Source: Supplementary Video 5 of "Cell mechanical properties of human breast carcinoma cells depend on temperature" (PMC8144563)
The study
The authors use magnetic tweezers to probe the mechanics of two cultured human breast cancer cell lines, MDA-MB-231 and MCF-7, at set temperatures from 25 to 45 °C, with and without drugs against the cytoskeleton. A fibronectin-coated superparamagnetic bead, 4.5 µm across, is bound to the cell through adhesion receptors, and a magnetic needle with a conical tip is placed 20 to 50 µm from it. The protocol is a constant 1 nN force for 2 s, then 2 s recorded with the force off.

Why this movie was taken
It shows a representative MDA-MB-231 cell at 45 °C at the beginning of an experiment, one of a set of movies taken early and late in the measuring session at 25 and 45 °C. No drug is mentioned. Single greyscale view, no fluorescent marker, 40-fold magnification, 35 frames. The dark shape at the bottom is the needle tip; the dark round object on the cell is the bead. Frame interval and the frames when force is on are not stated. Scale bar 10 µm.

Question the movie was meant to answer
What do the bead and the cell do during and after the force pulse at this temperature, and what does the cell look like?

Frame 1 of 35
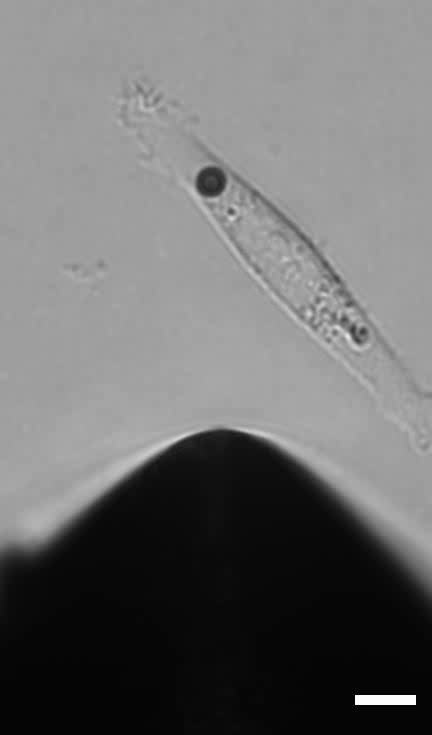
This MDA-MB-231 cell is adherent and spindle-shaped, the elongated mesenchymal form typical of the line, and at 45 °C it is still spread. It stretches at least 70 µm, with a body only about 10 µm wide that tapers toward a thin, ruffled, irregular end beyond the bead and a narrow process at the other. Holding that shape takes anchorage to the substrate and a cytoskeleton under tension, so the smooth, taut flanks and absence of rounding or obvious blebs argue against gross heat damage so far. Vesicles and granules cluster in the cytoplasm at the end of the body away from the bead; the paler middle probably holds the nucleus.

The bead sits where the body narrows toward the ruffled end. Its fibronectin is expected to engage integrins, which talin and vinculin couple to cortical actin, so pulling on it loads the cortex and the network behind it. The needle tip lies roughly 40 µm away, and its pull would run obliquely to the cell's long axis. In other cells, such a pulse gives a fast elastic jump and then slow viscous creep, with partial recoil on release; unrecovered displacement reflects flow, remodelling or bond slippage. One frame cannot show whether force is on, but the bead edge shows no obvious deformation, so I take this as the reference position.

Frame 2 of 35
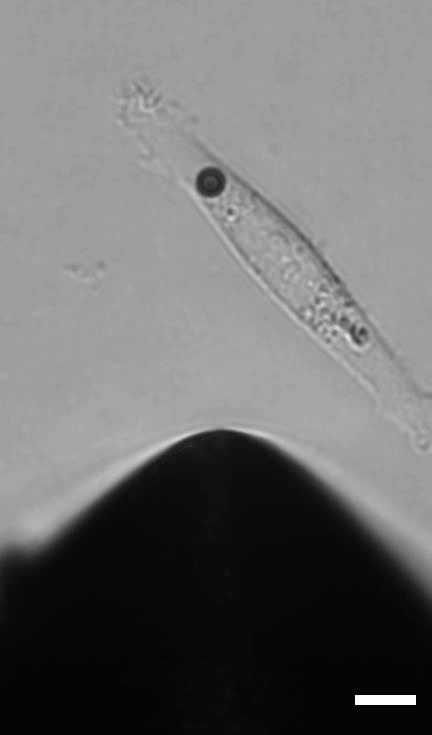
The cell and its bead hold still over this interval. The bead stays at the narrowing of the body, any shift being no more than about a pixel (roughly 0.2 µm), and the cell flanks, the ruffled end and the granule cluster keep their positions. The needle edge differs only in compression smoothing.

This tells us that the attachment shows no visible creep or slip over one frame. A 1 nN load would be expected to move a bead on a soft cortex quickly, so force is probably still off. A stiff, well-anchored site that yields less than these images resolve is also possible, and the unknown frame interval prevents a choice between them. Within a single interval, the cell also shows no retraction or blebbing, so its anchorage and shape persist at 45 °C, though this is too short to judge slower heat effects.

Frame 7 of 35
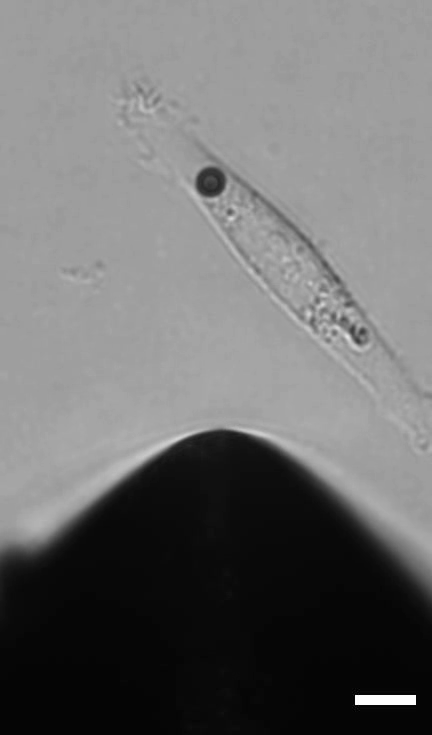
The cell still holds the bead in place, with no visible creep or slip over five more intervals. The bead stays at the narrowing of the body, within about a pixel (roughly 0.2 µm) of its starting position, with no steady drift toward the needle. The flanks, granule cluster and both ends also keep their positions, so the cell shows no sign of being pulled or contracting.

A longer baseline strengthens the reading that force is probably still off, because a soft cortex under 1 nN should creep cumulatively, even if its first jump were small. A very stiff, tightly anchored site remains possible; only a clear onset or release of movement would settle it. The stillness also suggests that myosin-driven pulling and cortical flow do not carry the bead measurably on this short timescale, so later displacement could be attributed to the magnet more safely. The cell still shows no rounding or blebbing at 45 °C.

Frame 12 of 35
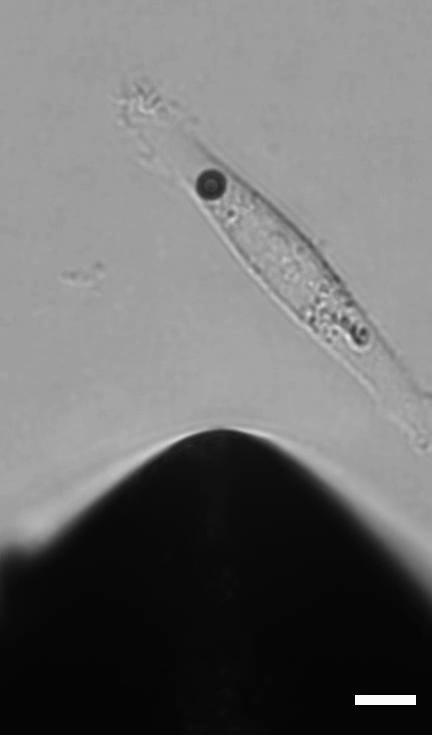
The cell has begun to yield beneath its bead, which is moving toward the needle by about 0.4 to 0.5 µm, a small but progressive shift of two to three pixels. Most of it accumulates over the first three or so intervals and then slows, with no recoil. This is probably the onset of the magnetic pulse, which supports reading the earlier stillness as a force-off baseline.

The gradual approach suggests viscoelastic creep, as actin filaments and crosslinks near the bead give way to load; any elastic jump is too small to separate from it. Bead rolling or slip of receptor bonds could contribute. If 1 nN is acting, the site resists with very roughly 2 nN/µm so far.

The granule cluster, the far flanks and both ends stay put, so stage drift or whole-cell dragging is unlikely. Deformation stays near the bead, and the cell remains spread, without blebs.

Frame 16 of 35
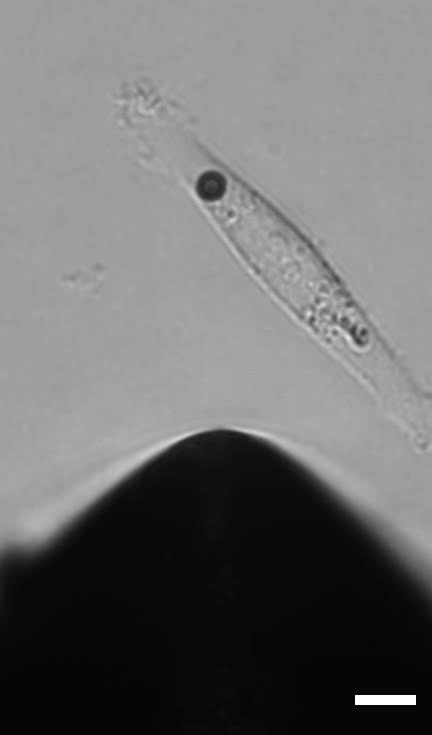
The attachment site is still yielding, but more slowly: the bead gains almost another 0.2 µm toward the needle over four intervals, reaching about 0.6 µm, with no recoil. Its pace has fallen from about 0.1 µm per interval at onset to roughly half that. Force is therefore probably still on, because an elastic cortex freed from its load would be expected to spring back at least partly.

A fast start followed by steadily slowing creep, without a plateau so far, fits an actin network whose filaments and crosslinks take up load and rearrange over a wide range of times. In other magnetic-tweezer work, MDA-MB-231 cells under a 1 nN, 2 s pulse at 37 °C creep as a weak power law (PMC7417586). Progressive bond rupture or detachment would more likely speed the bead up, so the receptor links seem to be holding, although slight rolling or slip cannot be excluded. A small vesicle about 6 µm behind the bead has followed it by roughly 0.25 µm, while the granule cluster and flanks stay put, so the strain fades within a few micrometres.

A faint shadow now darkens the outer flank of the needle, so something out of focus is probably approaching it. The cell shows no blebbing or retraction that can be tied to the pull.

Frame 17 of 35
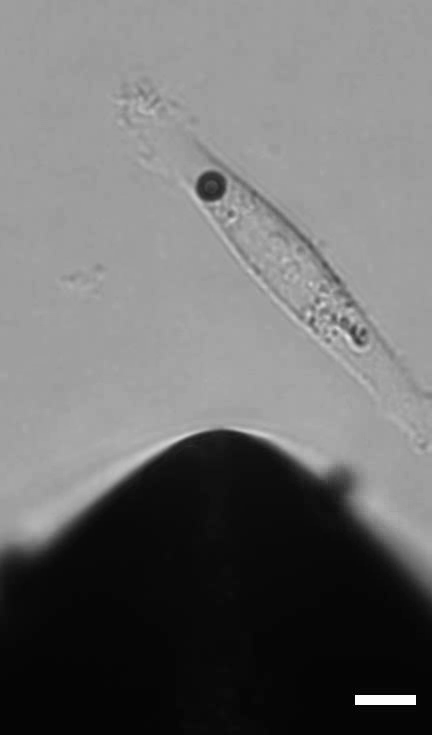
The cell keeps hold of its bead, about 0.6 µm from its starting point, with no resolvable step in this single interval, while a blurred, dark, round object comes to rest on the needle's flank. The shadow seen one interval earlier lay further out along the same flank and has now cleared, so the object has probably travelled about 10 µm toward the tip. It is roughly 4 to 5 µm across, so it is probably a second magnetic bead, loose in the medium or pulled off a cell out of view, and lying out of focus. Drifting debris is possible, but movement along the needle toward its tip, where the field should be strongest, strengthens the reading that force is on.

If so, it makes a useful contrast. A free bead meets only fluid drag, and under 1 nN would cover tens of micrometres within milliseconds, whereas the cell's bead has needed about ten intervals to move 0.6 µm. Receptor bonds and the actin network behind them are therefore probably carrying the load, with the creep slowed but not shown to have ended. The narrow process nearest the new object is not visibly disturbed, and the cell remains spread without blebs.

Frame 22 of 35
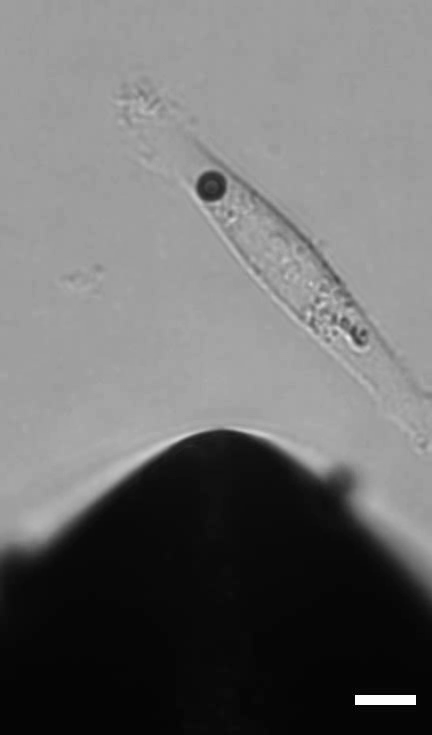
The cell lets its bead creep a little further and then begins to pull it back. Over the first four of these intervals the site keeps yielding at only about 0.03 µm per interval, reaching its greatest displacement, about 0.7 to 0.8 µm. In the last interval the bead reverses and returns by about 0.15 µm, its first clear step away from the needle. Force has therefore probably just been switched off, and elastic energy stored in stretched actin filaments and crosslinks is starting to pull the bead home.

Continued slow creep up to the turn means that the network never reached a resolvable balance under load. At its end, 1 nN would have been held at very roughly 1.3 nN/µm, softer than early in the pulse because the site kept flowing. A sudden stop or jump would have suggested bond rupture; neither appears. The object on the needle stays put, probably by adhesion or residual magnetism, so it does not follow the release.

The granule cluster and flanks show no matching shift, and the cell stays spread, so neither the load nor 45 °C visibly disturbs the body's shape on this timescale.

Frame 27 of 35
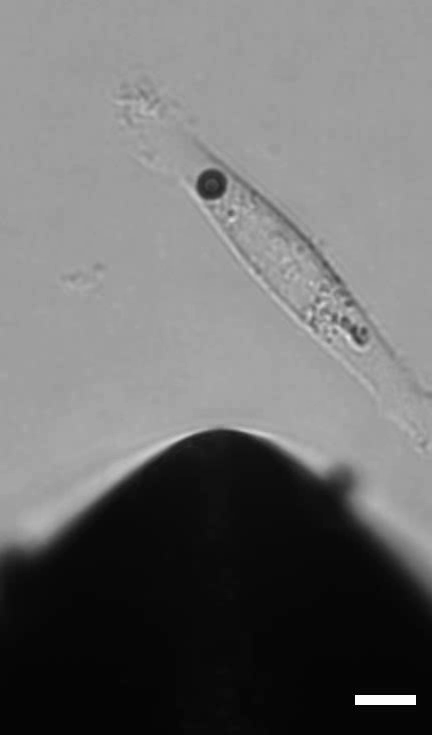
The cell continues to draw its bead back, away from the needle. The recoil that had just begun carries on through these five intervals by a further 0.15 to 0.2 µm, fastest at first and then slowing, so the bead has now regained about 0.3 µm, a little over 40% of its forward displacement. This supports the reading that force is off: elastic energy stored in stretched actin filaments and crosslinks is returning the bead, and the gradual slowing suggests that the network relaxes against its own viscous resistance.

The rest may be slow recovery still to come, or lasting change from crosslink turnover, bond slip or bead rolling. A bead still able to spring back remains coupled to the cell. The vesicle beside the bead drifts back with it, so the material near the attachment site recovers too. The second object stays on the needle, probably by adhesion or residual magnetism.

The flanks and granule cluster keep their places, so recovery is local like the deformation, with no blebbing.

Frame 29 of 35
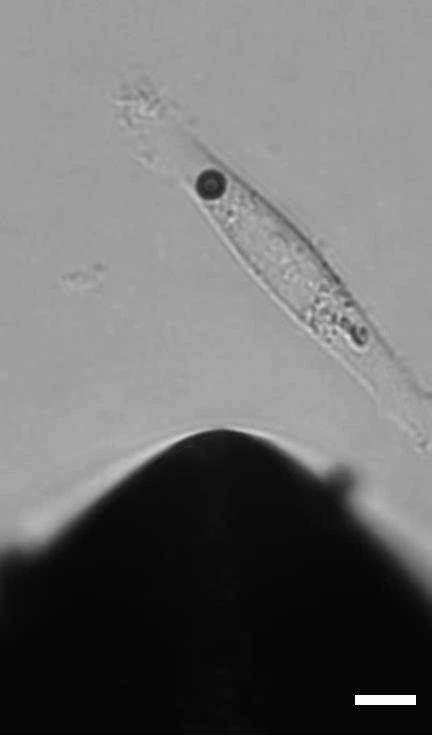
The cell holds its bead in the partly recovered position, with any further return over these two intervals no larger than about a pixel (roughly 0.2 µm). If force is off, as the earlier recoil suggests, the quickly stored elastic energy has largely been spent, and any recovery still under way is too slow to resolve here. In other adherent cells, such slow return reflects stretched actin networks relaxing against viscous drag and crosslink turnover. The shift that remains could therefore be unfinished recovery or lasting rearrangement, including receptor slip or bead rolling, and two intervals cannot separate these.

The object on the needle also stays attached, with no resolvable displacement, so it adds nothing about the force. The cell's granule cluster, flanks and both ends hold their positions without blebbing or retraction, so unloading does not visibly upset its anchorage at 45 °C.

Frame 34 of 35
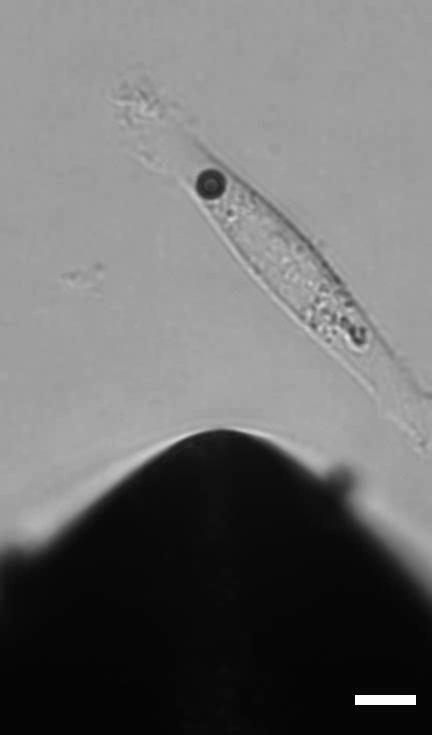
The cell is still drawing its bead back, but very slowly. Over five more intervals the bead returns by about 0.07 µm, small yet part of a steady trend, leaving about 0.3 µm of the forward shift, or somewhat over 40%. Recovery is therefore unfinished rather than settled, so part of what remains is slow elastic return; crosslink turnover, receptor slip or bead rolling could account for the rest.

If the loaded phase, about 14 intervals from first creep to recoil, was the 2 s pulse, one interval is roughly 0.14 s and the bead has had about 1.8 s to recover, close to the 2 s force-off period. On that estimate, the site returns part of its stored energy within a few tenths of a second and the remainder over seconds, as expected of an actin cortex with a broad spread of relaxation times.

The granule cluster and flanks hold their positions without blebbing. The ends are less still: since the start, the ruffled end's outer edge has spread outward by up to about 1 µm, and a tip of the opposite process has drawn in by roughly half a micrometre, probably slow protrusion and retraction by the cell itself. The cell therefore tolerates this pulse at 45 °C, but a few seconds cannot reveal cumulative heat damage.

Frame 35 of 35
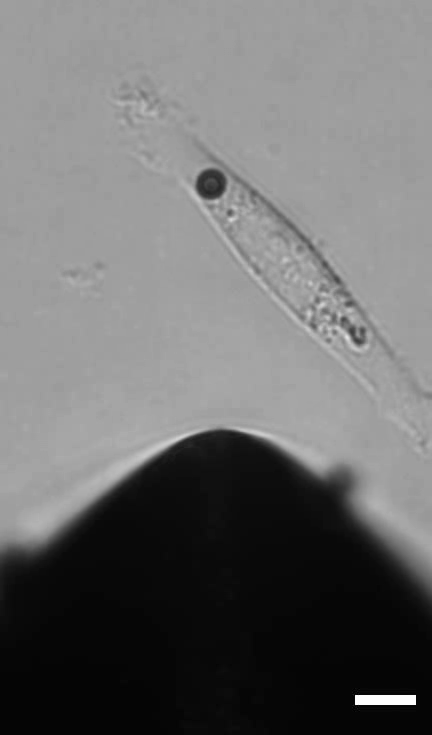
The cell does not visibly change over this last interval. It keeps its bead in the partly recovered position, and any further step is within the noise of the slow return already under way. The recording ends with about 0.3 µm, roughly 40% of the forward displacement, unrecovered. It cannot say how much of that would have returned later and how much was lost to crosslink turnover, receptor slip or bead rolling.

Across the movie, the attachment site behaves as a viscoelastic material: it creeps by about 0.7 to 0.8 µm at an ever-slower pace without reaching a plateau, then recoils quickly at first and slowly afterwards, presumably as force goes on and off. This resembles the weak power-law creep measured in this line at 37 °C (PMC7417586), though one trace this coarse would fit an exponential about as well. The bead stays bound, so its receptor links to the actin network probably survived the pulse. The cell ends spindle-shaped, spread and free of obvious blebs, with only small movements at its two ends, so early exposure to 45 °C leaves its anchorage largely intact. Whether heat softened the cortex needs many cells compared with 25 °C.

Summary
The MDA-MB-231 cell resists the bead through a chain that probably runs from fibronectin and integrins, via adaptor proteins, to cortical actin. Its attachment site is viscoelastic. The frame interval is unstated; if the loaded phase of about 14 intervals was the 2 s pulse, one interval is roughly 0.14 s.

In frames 1–7 the bead stays still, a probable force-off baseline. From frame 8 the site yields toward the needle, by about 0.45 µm at frame 12 and 0.6 µm at frame 16. Creep keeps slowing, from about 0.1 to 0.03 µm per interval, but never stops before its peak of about 0.7 to 0.8 µm at frame 21. A shadow on the needle's flank at frame 16 becomes a round object nearer the tip at frame 17, probably a loose magnetic bead being captured, consistent with force being on.

At frame 22 the bead reverses, as stored elastic energy is probably released. It recovers about 0.3 µm by frame 27 and creeps back slowly to frame 35, with roughly 40% unrecovered. The cell stays spindle-shaped and spread.

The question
The movie answers this partly. During the presumed pulse (frames 8–21), the bead creeps about 0.7 to 0.8 µm toward the needle, fast and then slower, without a plateau. After presumed release (frames 22–35), it recovers somewhat over half, quickly and then slowly, and stays attached. Such continued creep matches the weak power law reported for this line at 37 °C (PMC7417586), although this trace cannot exclude an exponential. The cell remains elongated, with smooth flanks, and shows no rounding, blebbing or detachment (frames 1 and 35).

Force timing is inferred, and the displacement is small, so the recovered fraction and the stiffness, falling from very roughly 2 to 1.3 nN/µm, are uncertain. In the companion 25 °C early movie, the MDA-MB-231 bead moves by a similar amount, about 0.8 µm; single cells cannot show what 45 °C changes or whether damage builds up later.

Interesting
1. Granular fragments outside the cell, beside its flank, sag toward the needle unevenly: one part by about 1.7 µm by frame 17, the other by about 0.4 µm, then partly back by frame 35. Some of this precedes the bead's movement, so drift or flow contributes as well as any weak pull. They could be tethered cell remnants or matrix. Membrane and fibronectin labelling, with a bead-free pulse, would test this.

2. The ruffled end changes outline and its outer edge advances by up to about 1 µm between frames 1 and 35, while a tip of the opposite process draws in by about half a micrometre. This may be active actin ruffling and rear retraction, unrelated to the pull. I am moderately sure; LifeAct imaging with and without force, or with an Arp2/3 inhibitor, would test it.

3. A vesicle about 6 µm from the bead follows it by roughly 0.25 µm and partly returns, while the far granules shift by about 0.1 µm or less. Strain therefore seems to fade within a few micrometres, though organelle transport is possible. Confidence is moderate; tracking labelled lysosomes or mitochondria, with and without actin or microtubule drugs, would separate these.

